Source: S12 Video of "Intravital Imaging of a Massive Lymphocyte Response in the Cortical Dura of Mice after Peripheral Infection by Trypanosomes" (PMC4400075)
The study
The authors infect C57BL/6 reporter mice intraperitoneally with Trypanosoma brucei brucei GVR35 and use a two-photon microscope, through the thinned skull of the living, anaesthetised mouse, to film immune cells and parasites in the cortical meninges and superficial brain.

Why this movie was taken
It is part of the description of T cell movement, here at 40 days post infection. T cells express a fluorescent protein under the hCD2 promoter (red here, so probably DsRed). The caption does not explain the blue; elsewhere in the paper blue is often second harmonic signal from skull bone or collagen. It is a single-panel side view of a Z-stack, probably the 75 µm stack of Fig 6B. Lines are automated tracks, colour-coded by time (bar at lower right); small spheres mark cells detected at the current time point. The printed clock runs from 0 to 22 min 15 s; if each of the 50 frames is one time point, the interval is about 27 s. Scale bar 50 µm.

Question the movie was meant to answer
In which directions and at what depths do T cells move during the recording?

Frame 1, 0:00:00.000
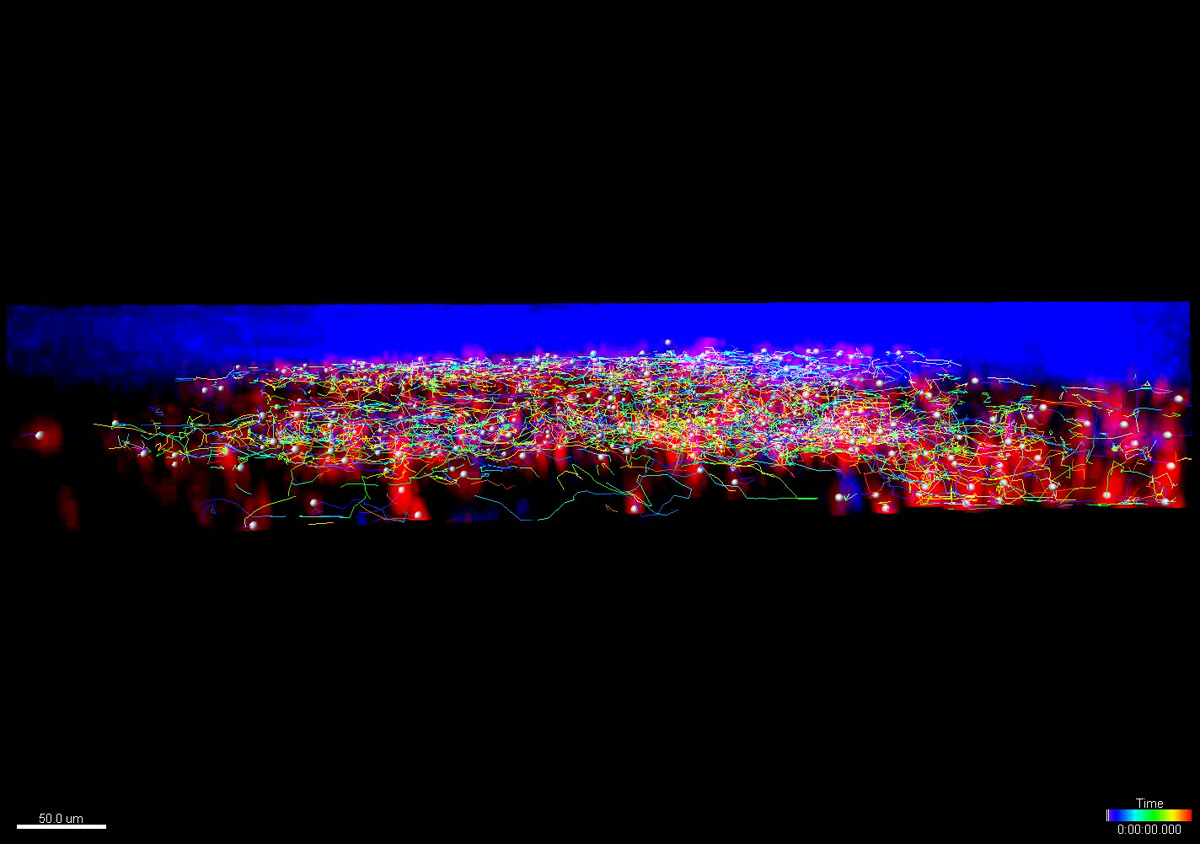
The system is the cortical meninges of a living mouse in late *T. brucei* infection, seen from the side. Second harmonic signal at the top is probably skull bone with adjoining collagen. Beneath it should lie collagen-rich dura, then a thin arachnoid, cerebrospinal fluid space, pia and superficial cortex, though no label marks these boundaries. In other *T. brucei*-infected mice, T cells gather mainly in the dura, in spaces unrelated to blood vessels, with occasional cells at the level of the pia late on (PMC5595162). They probably crawl by actin-driven, amoeboid movement. The movie asks whether they move within layers or between them, toward or away from the brain. Parasites are not displayed.

At 40 days, the T cell reporter shows a heavy infiltrate, packed in a band that starts at the bone and thins abruptly below it over much of the field, but reaches the stack floor at one side. The tracks already cover the whole recording, so they preview the movement: in the crowded band most run parallel to the skull, suggesting confinement by sheet-like tissue, while some deeper and lateral paths are oblique or vertical. Direction cannot yet be judged. Axial blur stretches the cells vertically, and perspective places near and far cells of equal depth at different heights, so depths are approximate. The flat tracks at the lower edge probably reflect the imaging limit, so T cells may extend further down.

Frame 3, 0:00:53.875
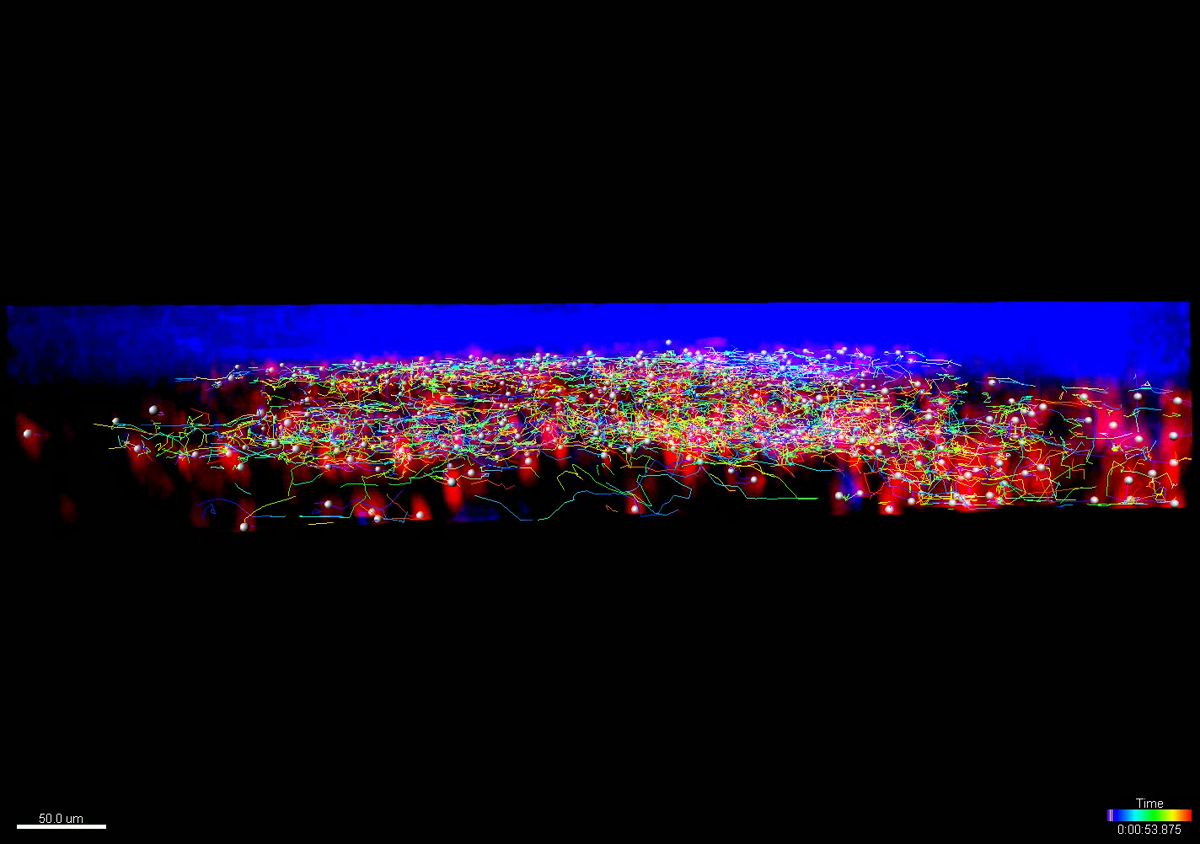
The T cells are actively crawling, but each behaves independently: neighbours differ in speed and direction, so bulk tissue drift cannot explain the movement. The clearest mover starts just beneath the crowded band and shifts about 17 µm sideways and 13 µm deeper in 54 s, ending just above the stack floor, where another T cell has appeared. A T cell close by hardly moves. The isolated cell at the edge of the infiltrate travels about 7 µm at nearly constant depth, and several deep cells stay in place. The fast cell's roughly 24 µm/min by the scale bar is fast but plausible for amoeboid T cells, though axial blur and perspective make both its depth and its speed uncertain.

This mixture probably reflects cells searching while others pause on antigen-presenting cells, matrix or vessel walls, none of which is labelled. The descent shows that some T cells change depth, but without a marked pia it is not evidence of brain entry. The infiltrate's overall distribution is unchanged, so there is no collective migration toward or away from the brain yet.

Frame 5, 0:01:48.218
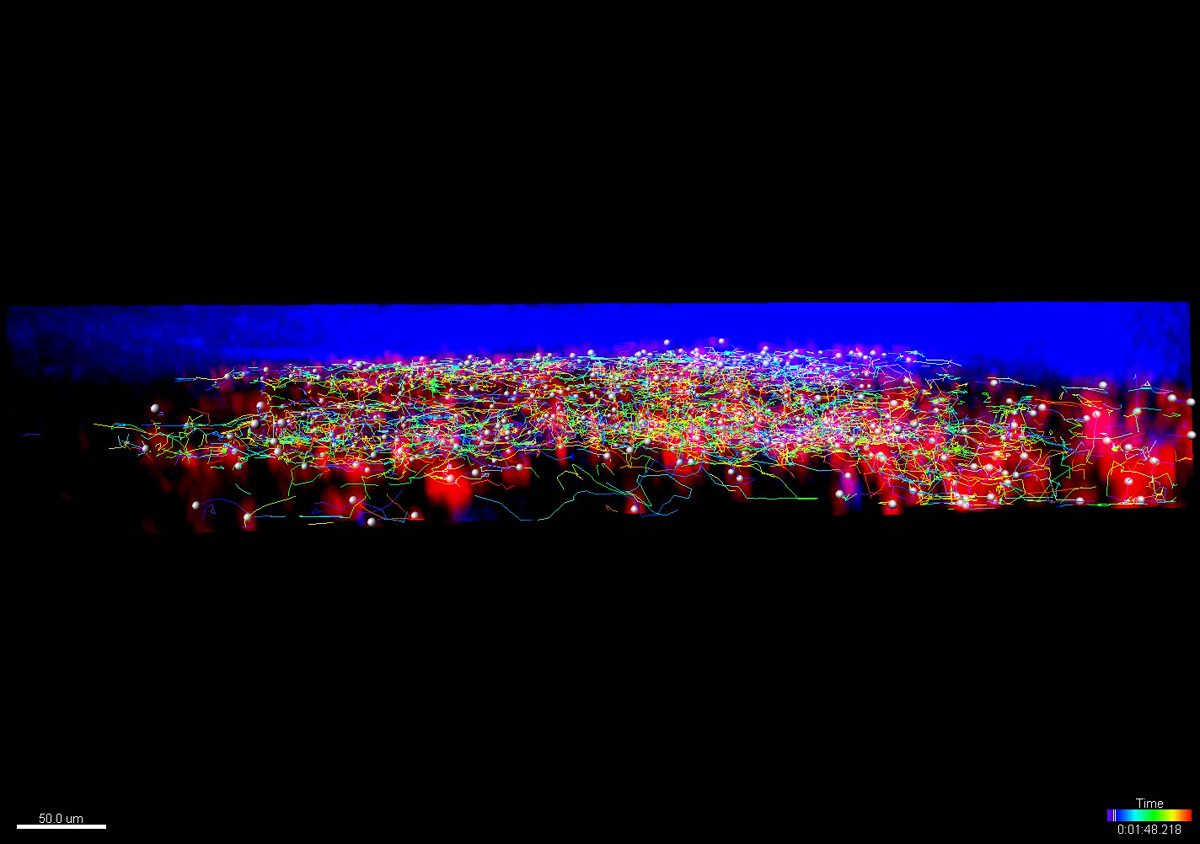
The T cells keep crawling individually, and they now change depth in both directions. In the lateral part of the infiltrate, where cells reach the stack floor, a few upper T cells move about 8-10 µm deeper in 54 s, while a lower one appears to rise about 7 µm. A T cell near the bone beside them holds its position, so the tissue itself has not shifted. These opposing moves argue against a shared pull toward the brain and fit local searching, probably steered by short-range cues and matrix, though axial blur limits the depth estimates.

Elsewhere, a deep T cell slides roughly 14 µm nearly parallel to the skull while another stays put, consistent with move-and-pause behaviour. The isolated T cell disappears at the field boundary, probably by crawling out of the volume. The reporter brightens around one nearly stationary deep cell, too quickly for new expression; overlap with an arriving T cell is more likely. The infiltrate's overall distribution remains unchanged.

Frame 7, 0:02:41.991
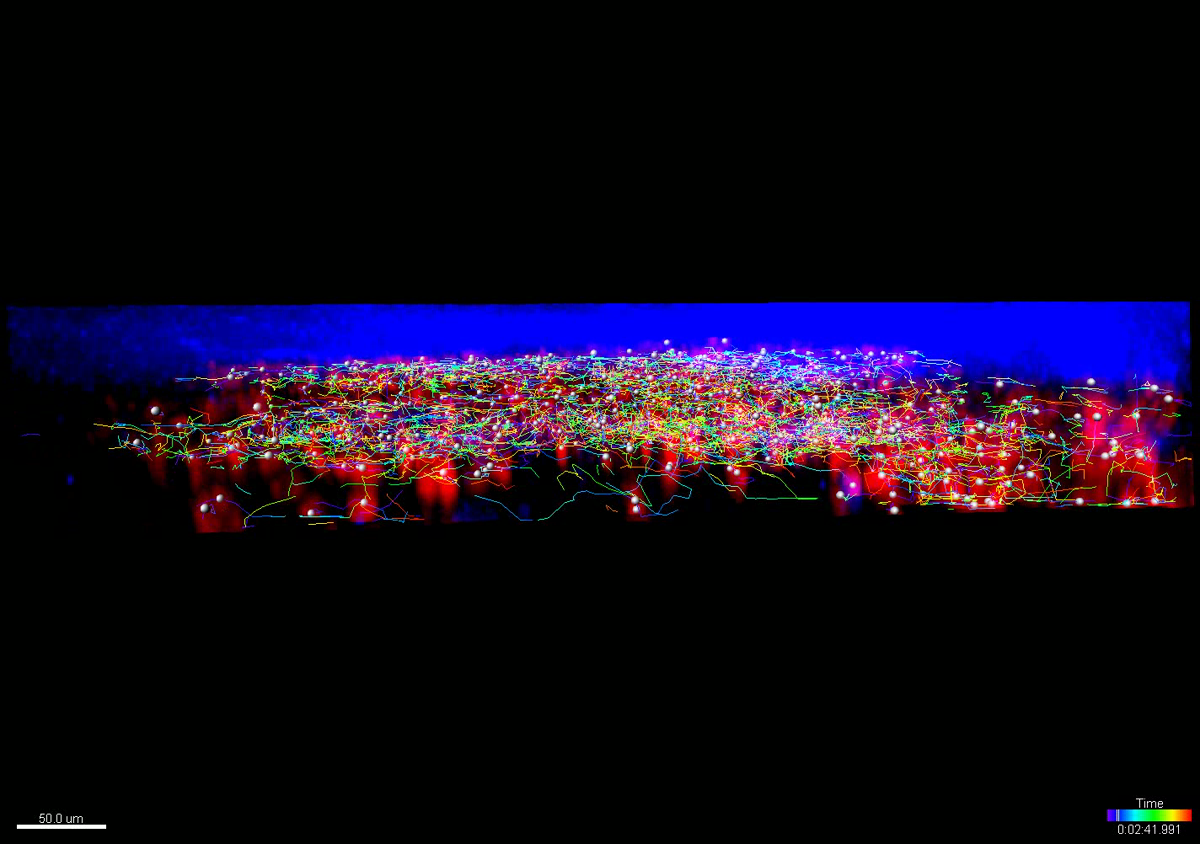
The T cells near the bone are now moving mainly along the tissue layer rather than across it. At the crowded lateral side, two enter from the field edge: one advances about 10 µm inward while rising roughly 6 µm toward the skull, and the other covers about 13 µm at nearly constant depth, mostly in the second half of the interval. A third near-bone cell moves the same way by about 7 µm, whereas a T cell just below it stays put, ruling out tissue drift. Their shared heading may reflect a common fibre, vessel or chemokine cue, but three cells are too few to establish guidance.

Deeper in that region, one T cell probably drops about 12 µm to the stack floor and pauses, and the bright reporter cluster thins as cells disperse. At the sparse opposite side, reporter brightens at the floor, probably as a T cell arrives, perhaps from below. Movement remains bidirectional in depth, with no net descent.

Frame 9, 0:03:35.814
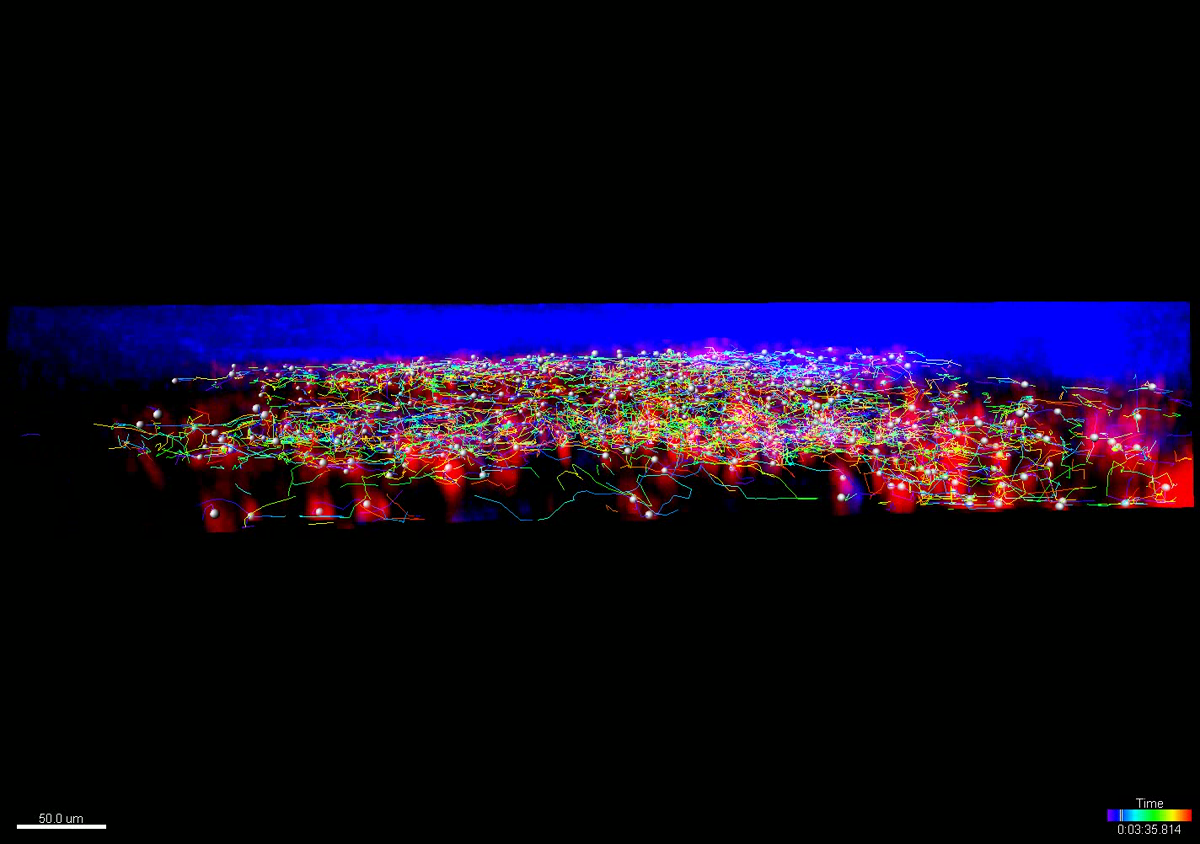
The T cells continue to move between depths and along layers. In the lateral infiltrate, one descends about 11 µm, faster in the first half of the interval, while a neighbour at its starting depth stays within 1 µm. That contrast points to individual crawling rather than tissue displacement. At the sparse opposite side, a deep T cell travels about 17 µm sideways and 10 µm deeper, reaching the stack floor. Along the floor elsewhere, another slides roughly 10 µm, mostly in the second half, beside a pausing cell.

Reporter signal spreads inward from the lateral edge near the floor, probably because one or more bright T cells crawl in from outside the volume; new expression would be too slow. The tracked cell there appears to rise about 8 µm, but the tracker may have switched to a newcomer.

The shared heading near the bone has not persisted: one cell pauses and others are no longer detected, weakening the case for sustained guidance. The infiltrate still shows no net shift toward the brain.

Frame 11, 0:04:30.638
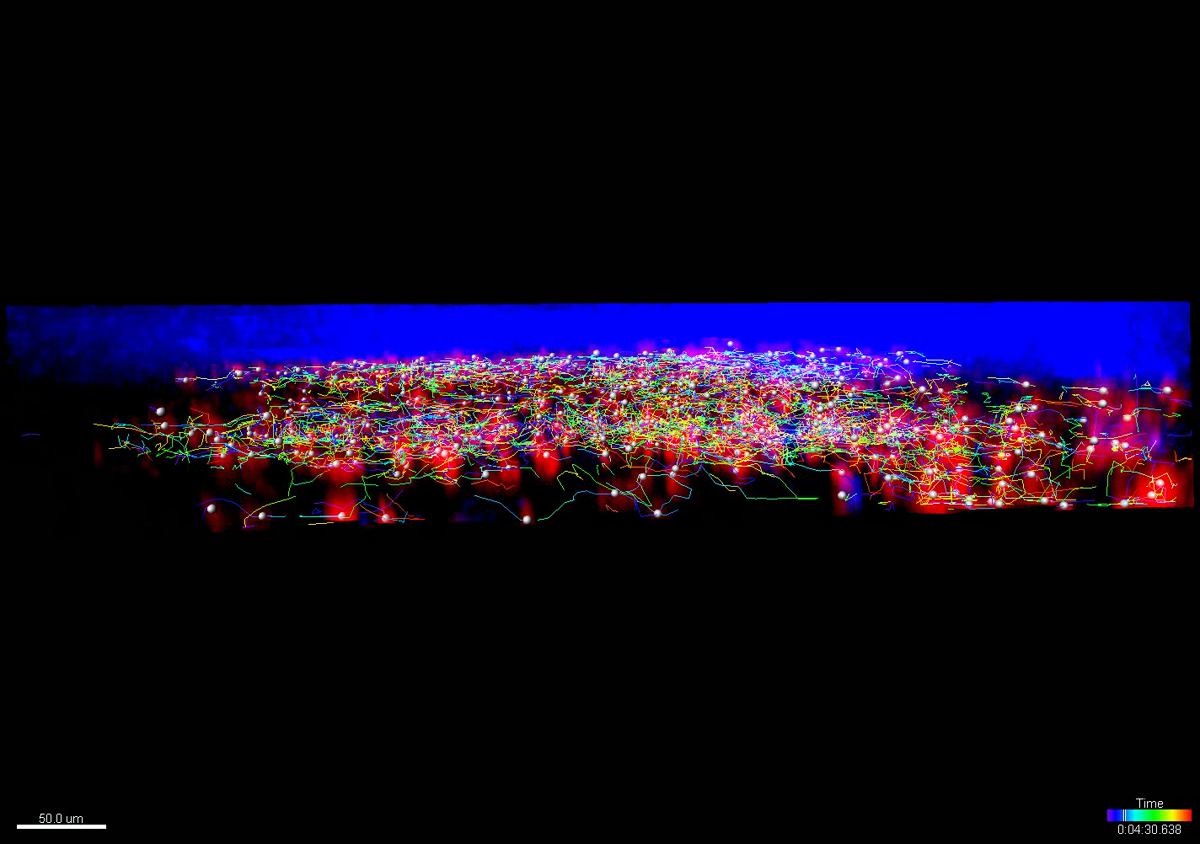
The T cells at the stack floor are now crawling mostly along the layer. Beneath the sparse side, three slide roughly 7, 13 and 10 µm toward the crowded lateral side; the third also sinks about 8 µm. The first two pause before moving in the second half of the interval. A neighbouring T cell barely shifts and another farther along travels about 10 µm the opposite way, so this is individual motility rather than drift. A further T cell appears at the floor and stays nearby, probably having arrived from below or become detectable.

At the lateral edge, the bright reporter shifts inward and two T cells are now detected where one was, supporting the suspected entry. Nearby, one T cell waits, then covers about 14 µm while descending about 5 µm, if tracking is continuous. Near the bone, another moves about 10 µm outward, against the earlier inward heading, further weakening a persistent directional cue. Pauses followed by bursts probably reflect local searching; there is still no collective descent.

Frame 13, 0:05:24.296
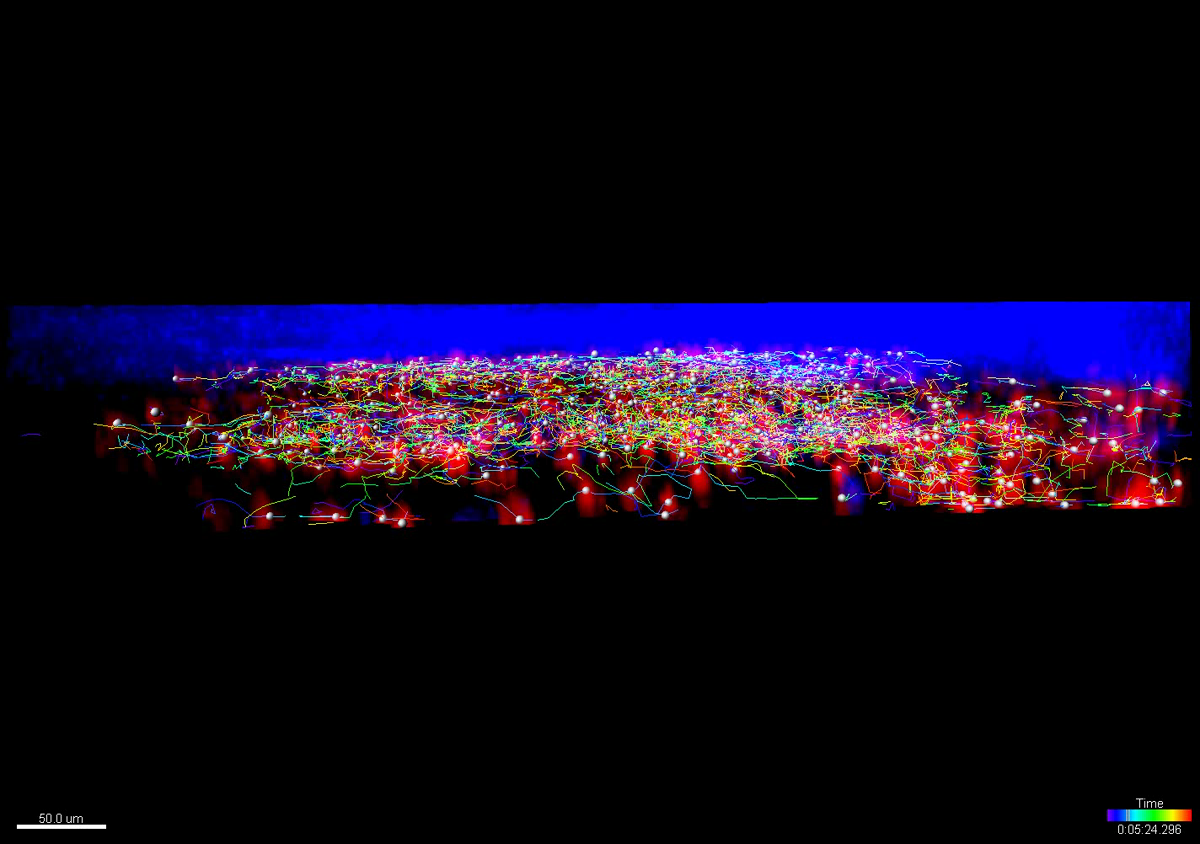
The T cells just beneath the crowded band are sliding along the layer in opposite directions. One covers about 16 µm toward the sparse side, mostly in the first half of the interval, while a nearby T cell moves about 14 µm toward the crowded lateral side. Both hold nearly constant depth, and another T cell at a similar level stays put. This excludes drift and argues against one dominant chemokine gradient; local contacts probably steer each cell.

At the floor beneath the sparse side, the three cells that recently slid inward now diverge: one creeps about 4 µm further, one backs up about 3 µm and the third pauses. A T cell newly detected beside one of them sinks about 7 µm. Reporter broadens around another in the second half, probably because a T cell enters from below; a neighbouring cell loses its marker but leaves faint reporter, so it may have slipped below the imaged volume. At the lateral edge, the bright signal settles toward the floor as it weakens, suggesting small descents and some departures. Exchange across the stack floor is plausible, but net descent is still not evident.

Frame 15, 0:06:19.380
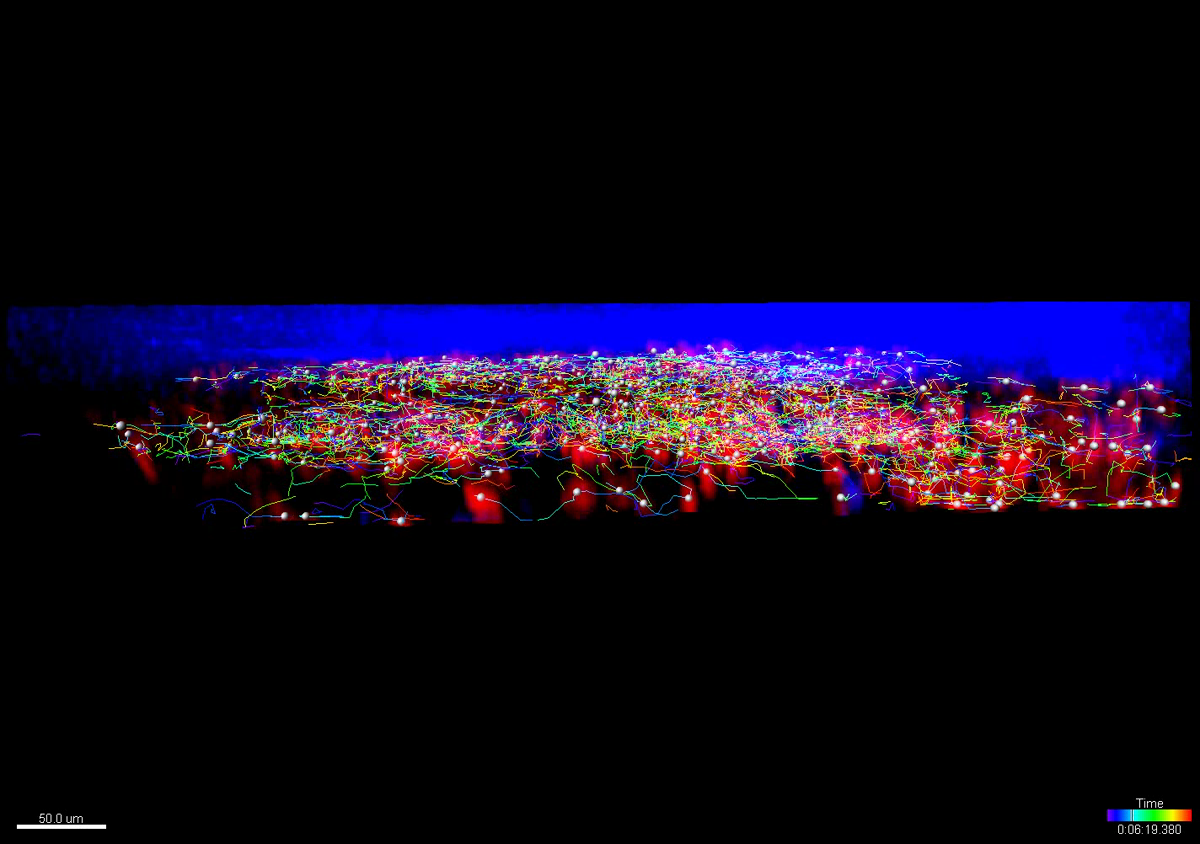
T cells deep beneath the crowded band are now climbing back toward the skull. One that was at the stack floor crawls about 22 µm toward the sparse side while rising roughly 12 µm, mostly in the first half of the interval, and its bright reporter moves with it. A T cell just above its path hardly moves. Farther along, two closely spaced cells separate: one travels about 12 µm toward the sparse side and rises 6 µm, while the other goes about 11 µm the opposite way. At the floor of the sparse side, two more converge from opposite directions.

These reversals show that reaching the floor need not commit a T cell to the brain, and they fit local searching with brief contacts that cannot be resolved here. Bright reporter at the crowded lateral edge fades in the second half, probably as cells disperse or leave.

